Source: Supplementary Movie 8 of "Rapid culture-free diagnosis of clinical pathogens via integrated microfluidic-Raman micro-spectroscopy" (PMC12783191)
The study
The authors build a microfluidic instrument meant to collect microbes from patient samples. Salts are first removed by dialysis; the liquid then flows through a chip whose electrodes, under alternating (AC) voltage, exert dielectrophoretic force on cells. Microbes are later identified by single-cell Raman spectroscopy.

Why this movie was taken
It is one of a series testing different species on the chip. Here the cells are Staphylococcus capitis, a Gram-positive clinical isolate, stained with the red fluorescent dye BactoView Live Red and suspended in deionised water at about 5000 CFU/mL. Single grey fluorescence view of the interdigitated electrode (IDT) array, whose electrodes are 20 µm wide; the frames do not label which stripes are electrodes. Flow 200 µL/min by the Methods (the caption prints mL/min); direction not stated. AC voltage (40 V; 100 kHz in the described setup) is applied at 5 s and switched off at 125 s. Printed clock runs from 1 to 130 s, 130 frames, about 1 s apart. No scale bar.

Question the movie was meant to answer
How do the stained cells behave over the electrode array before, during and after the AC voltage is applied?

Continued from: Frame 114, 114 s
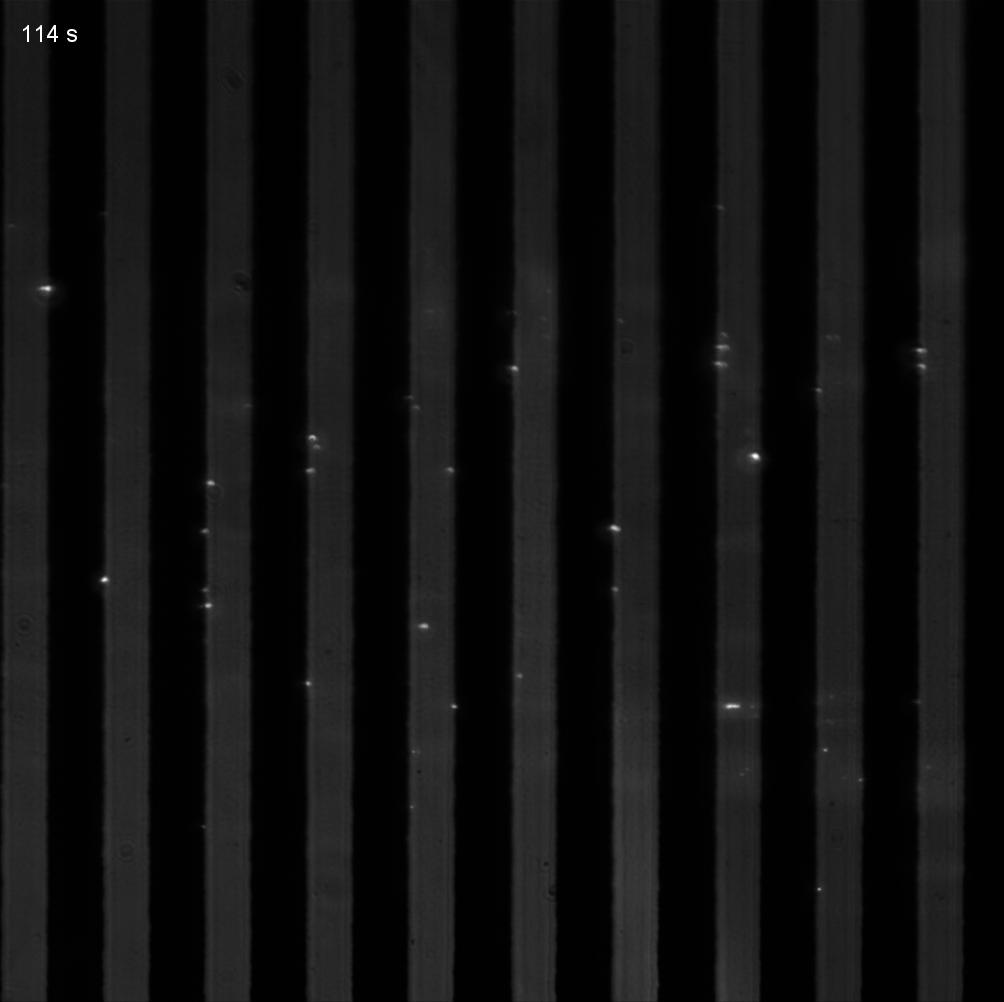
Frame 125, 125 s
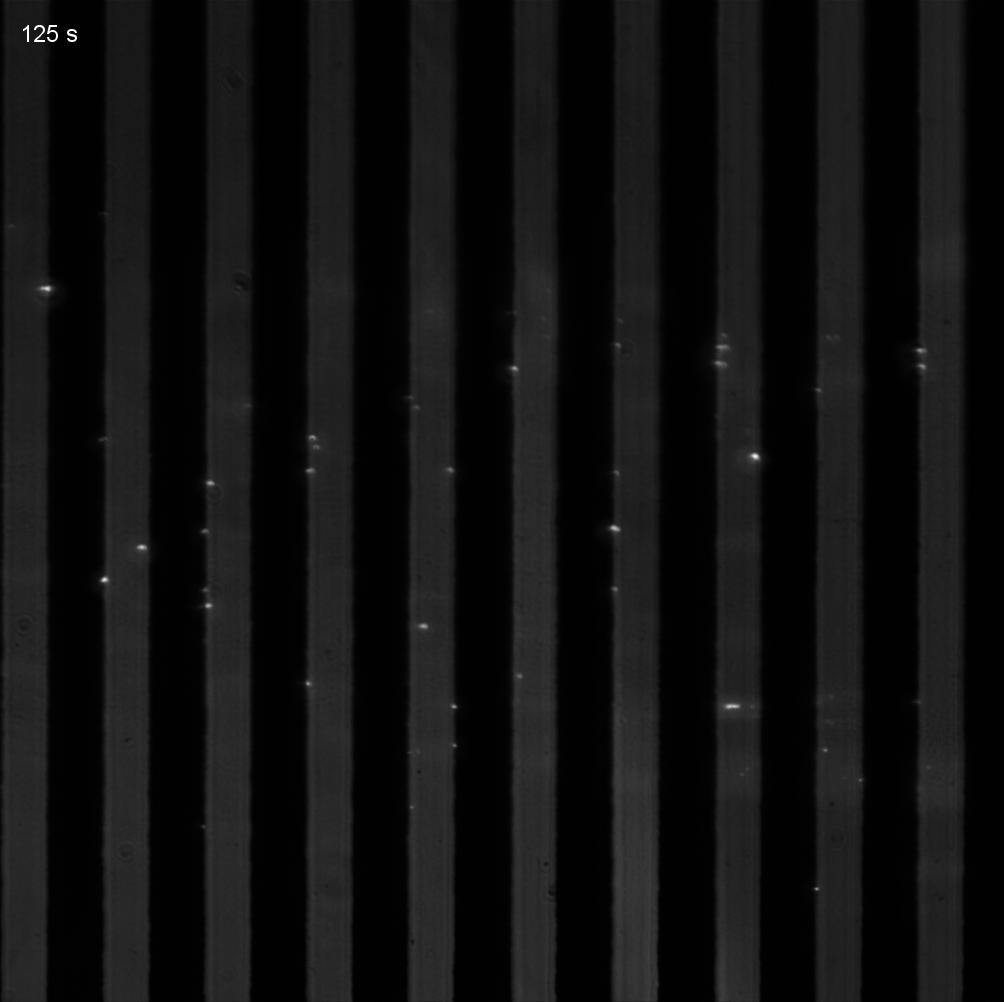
Capture has moved slightly ahead of escape again, lifting the held *S. capitis* population from about 36 to about 39. Over the whole stretch since 80 s that is little net change, so small swings like this one and the slight dip before it are probably chance in sparse, random arrivals; with so much edge still empty, the array is not filled. About five cells or clusters join: one on a preferred border by 116 s, a bright one and a dimmer one on opposite borders by 121 s, and two more on preferred borders by 125 s. Only one clear loss appears, a faint cell on a preferred border.

One of the late arrivals is barely trapped. A faint cell seen at 119 and 121 s seems to shift one way along its edge by 123 s and partly back by 125 s, unless different cells took turns there. That would fit weak holding along the edge.

At 125 s, when the voltage is due to go off, the trapped cells have not yet let go. This frame probably catches the switch before any visible response; the next seconds should separate field-held cells, which drag should carry away, from those stuck to the surface.

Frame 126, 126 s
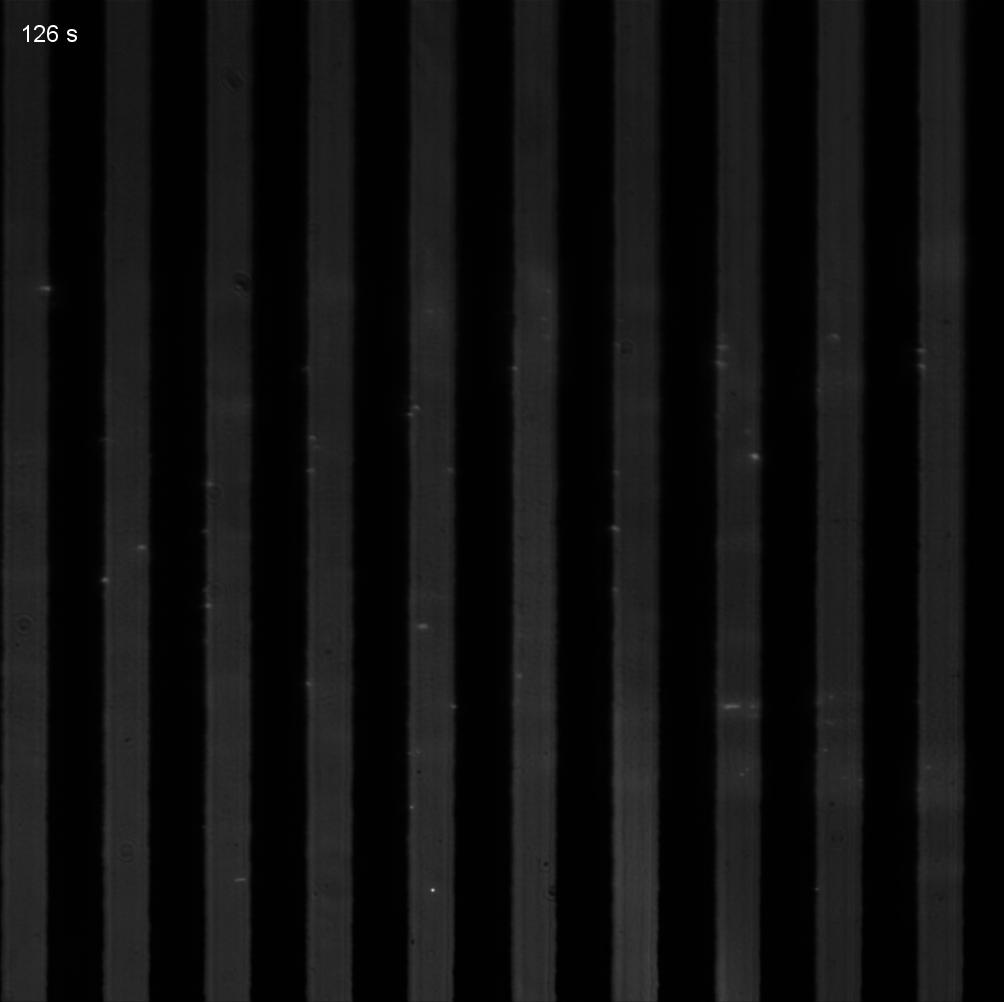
The hold on most captured *S. capitis* cells has probably just ended. Nearly every cell caught during the voltage dims at once, to about 30% of its brightness a second earlier, but appears in the same place, while the stripes and several points present before voltage-on barely change. That argues against weaker illumination or bleaching. Bright clusters and faint single cells, caught early or late, keep nearly the same fraction, as expected if the exposure straddles the switch-off and each point records a cell held for the first third or so of the frame and then swept away. Cells lifting out of focus would be unlikely to dim so equally; video-frame blending could look similar. The shared timing suggests that the field, not firm adhesion, held most of them.

One cell caught at 31 s does not dim, so it may have stuck to the surface meanwhile.

A short streak lying crosswise inside one stripe and a sharp, bright point inside another appear where nothing had been held. They could be bodies in passage or ones that have just touched down after the field went off; this frame alone cannot tell, so they do not show flow direction. The few new faint border spots could be cells caught just before release.

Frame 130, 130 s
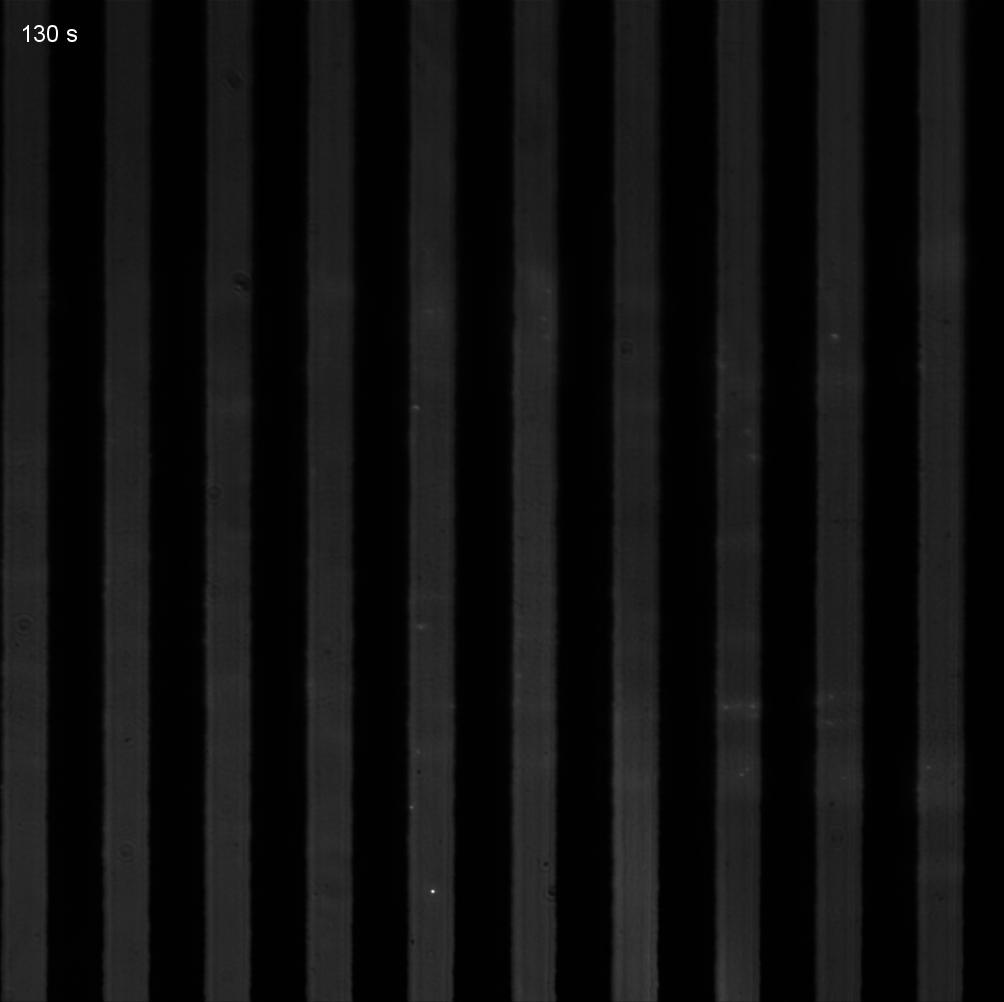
With the field gone, drag has cleared almost all the captured *S. capitis* cells. Those dim at the borders at 126 s are missing or reduced to barely visible traces by 127 s, and no border captures anything new through 130 s. Most cells had therefore not bonded firmly to the surface, even after up to two minutes of holding; polarisation was balancing drag, and it ended with the voltage. Simultaneous loss on every stripe supports this over random escape. No cell is seen leaving, probably because each crosses the view between exposures, so flow direction stays inferred.

The faint points left mostly match those present before voltage-on, so they are probably adhered cells or debris. A few do not. In one pair the outer partner leaves while the inner, caught at 31 s, stays at unchanged brightness, so that cell had probably adhered. Much fainter points also remain where some brighter bodies had been held, perhaps single cells or stained material left behind.

Neither of the two bodies that appeared at 126 s was in free transit. The streak stays put until 128 s before vanishing, and the sharp point never moves. Both were about a quarter dimmer at 126 s than at 127 s, roughly the complement of the captured cells' dimming, so they probably came to rest as the field went off: the streak loosely, the point firmly, if it is a cell at all.

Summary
*S. capitis* cells are held here when an AC field polarises them more than the surrounding ion-poor water, drawing them to strong field at electrode edges (positive dielectrophoresis). Models of S. aureus in deionised water predict such attraction at 100 kHz [PMC9048846]. Flow drag opposes it. Before the voltage (1 to 5 s), only sparse, stationary points are visible, probably adhered cells or debris. The first new cell is held by 9 s and seven by 18 s. The population then grows in small, uneven steps to about 32 by 68 s and 36 by 80 s, and stays near 35 to 39 until 125 s as new captures become rarer, almost all on grey-stripe borders. Arrivals from a dilute suspension probably set this pace. Trapping is dynamic: some cells are lost, slide along edges, are replaced at the same spot or apparently hop to another edge. At 126 s, just after switch-off, nearly all captured cells dim together to about 30% of their brightness; by 127 s almost all are gone, and few points remain at 130 s. Most cells were therefore held by the field, not by firm adhesion.

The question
Before voltage, cells show no ordered capture (1 s). During voltage, they accumulate at stripe borders, mostly on one side, with continuing exchange (9, 52, 80 and 125 s). After voltage, almost all leave within about two seconds (126 to 130 s); *Enterococcus faecium* and *Candida glabrata* in companion movies also release together. The movie answers the qualitative question clearly: capture depends on voltage and is largely reversible. It only partly explains the mechanism. Edge capture supports positive dielectrophoresis, but electrodes are unlabelled. In the *E. faecium* movie, chains of cells bridge grey stripes from border to border, as chains along field lines would, so the grey stripes are probably the gaps and the dark ones opaque electrodes that could hide cells. Flow direction is inferred. Capture efficiency cannot be judged because passing cells are not seen, and there is no voltage-off control of equal length.

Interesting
First, most captured cells occupy the same border of each stripe (about 27, against 7 on the opposite one, near the end). When one cell vanishes as another appears nearby on a different border or stripe, eleven pairings go toward that side and one away, where chance timing would give one or two each way. Drag may press cells crossing a gap against the next electrode edge. I am confident of the bias, moderately of the cause: *E. faecium* shares the bias, but the larger yeast *C. glabrata* does not clearly. Reversing flow and filming at high speed would test it.

Second, two elongated bodies are held inside stripes, beside or on points present at 1 s. At one, an original point becomes brighter and elongated at 97 to 98 s, just as a spot level with it on the next stripe disappears, then returns to a faint point by 130 s. Stuck cells may distort the field and recruit newcomers into short, reversible chains. Confidence is moderate; seeding the array with adhered cells and varying voltage would test it.

Third, a few points remain at 130 s where nothing was visible at 1 s. One cell caught at 31 s keeps its brightness through switch-off, so it probably adhered; the others are far fainter than the bodies held there. Some cells, perhaps damaged or stickier members of a cluster, may adhere. Confidence is moderate for the first and low for the rest. Viability staining, longer holding and stronger rinsing would help.

